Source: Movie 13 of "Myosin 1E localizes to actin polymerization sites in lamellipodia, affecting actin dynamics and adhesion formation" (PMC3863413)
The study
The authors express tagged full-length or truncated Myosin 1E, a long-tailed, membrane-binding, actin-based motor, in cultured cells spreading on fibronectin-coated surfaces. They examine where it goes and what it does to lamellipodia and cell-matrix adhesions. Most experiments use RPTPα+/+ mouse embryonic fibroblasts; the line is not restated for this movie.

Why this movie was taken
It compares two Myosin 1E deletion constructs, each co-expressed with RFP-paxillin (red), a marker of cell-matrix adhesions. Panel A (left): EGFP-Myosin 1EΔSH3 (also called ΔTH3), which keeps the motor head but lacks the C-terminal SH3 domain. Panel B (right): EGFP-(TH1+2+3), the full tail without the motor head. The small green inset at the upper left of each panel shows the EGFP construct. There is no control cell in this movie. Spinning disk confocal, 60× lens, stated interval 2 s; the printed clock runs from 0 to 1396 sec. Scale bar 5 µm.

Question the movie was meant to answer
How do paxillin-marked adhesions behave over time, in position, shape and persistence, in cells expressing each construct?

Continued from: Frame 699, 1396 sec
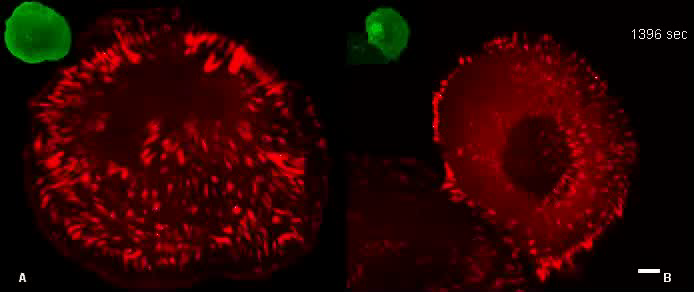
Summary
Spreading fibroblasts push out actin-driven lamellipodia and anchor them to fibronectin through integrin adhesions that recruit paxillin. The tail-expressing cell's free margin advanced by 1–3 µm, mainly in the first 100 s, then drew back slightly while the contact corner gained a new foothold by 356 s. Small paxillin puncta became discrete by 208–356 s, enlarged modestly until about 500 s and then persisted; those near the contact corner drew into a band. A row over the nuclear margin, clear from about 390 s, lasted to 1396 s. Two abrupt brightness steps, near 84 and 1028 s, were imaging changes; between and after them cytoplasmic signal fell gradually.

The ΔSH3 cell began with a paxillin belt, and its edge never settled. The lobe opposite the merged adhesions grew until about 150 s and collapsed by 536 s. The lobe beside the merged adhesions advanced 6–7 µm by 536–716 s, then retracted almost completely between 780 and 1108 s, as the EGFP image also shows. A second lobe grew from about 356 to 1028 s, and a sheet on the margin opposite it spread from 780 s to the end. Meanwhile, the area of paxillin adhesions beneath the body about doubled, mostly between 330 and 780 s, and they lengthened. The merged adhesions kept their site but ended thinner and divided.

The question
Largely answered for these two cells. In the ΔSH3 cell, belt adhesions stayed within about 1 µm of their sites while lobes advanced and withdrew beyond them; adhesions beneath the body enlarged and elongated, and at least one formed after 650 s and lasted to the end. Losses were confined to a belt sector (by 536 s), part of the merged adhesions and small spots on retracting lobes. The lobe-edge spots moved inward by about 5 µm between 900 and 1396 s, so not every adhesion was fixed. In the tail-expressing cell, paxillin was initially diffuse, then formed mostly short adhesions that stayed put for many minutes. Individual lifetimes are uncertain because of crowding, compression and brightness changes. With one cell per construct, different starting stages, no control and possible endogenous Myosin 1E, the movie cannot show that either deletion caused these behaviours.

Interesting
1. As the thin lobe of the ΔSH3 cell retracts, paxillin spots on its edge first brighten (by 900 s) and then move inward at roughly 0.6 µm/min, close to the slow lamellar actin flow of about 0.5 µm/min measured in other spreading fibroblasts (PMC2535565). They may be gripped by that flow and reinforced by it before they slip. I'm sure of the inward movement and unsure of the cause; test with two-colour actin and paxillin imaging and brief Rho-kinase inhibition.

2. The ΔSH3 cell's belt loses about half its paxillin in one sector by 536 s, before the edge there moves; the second lobe starts just beside that sector from about 356 s and extends across it after 600 s. Adhesion loss may permit local protrusion. I'm moderately sure of the order, but it is one event; test by TIRF of paxillin and actin, with local Rac activation.

3. The tail construct's EGFP is concentrated on the contact side of the nucleus, with puncta at 356 s, whereas EGFP-ΔSH3 fills its cell with a slightly brighter rim. The motor head may be needed to reach the edge, while the tail binds internal membranes. Confidence is low because the insets are small and cell thickness varies; test with full-size imaging, endosome and Golgi markers, and a TH1 lipid-binding mutant. The tail-expressing cell's nucleus also drifts about 2–3 µm away from the neighbour, for unknown reasons.

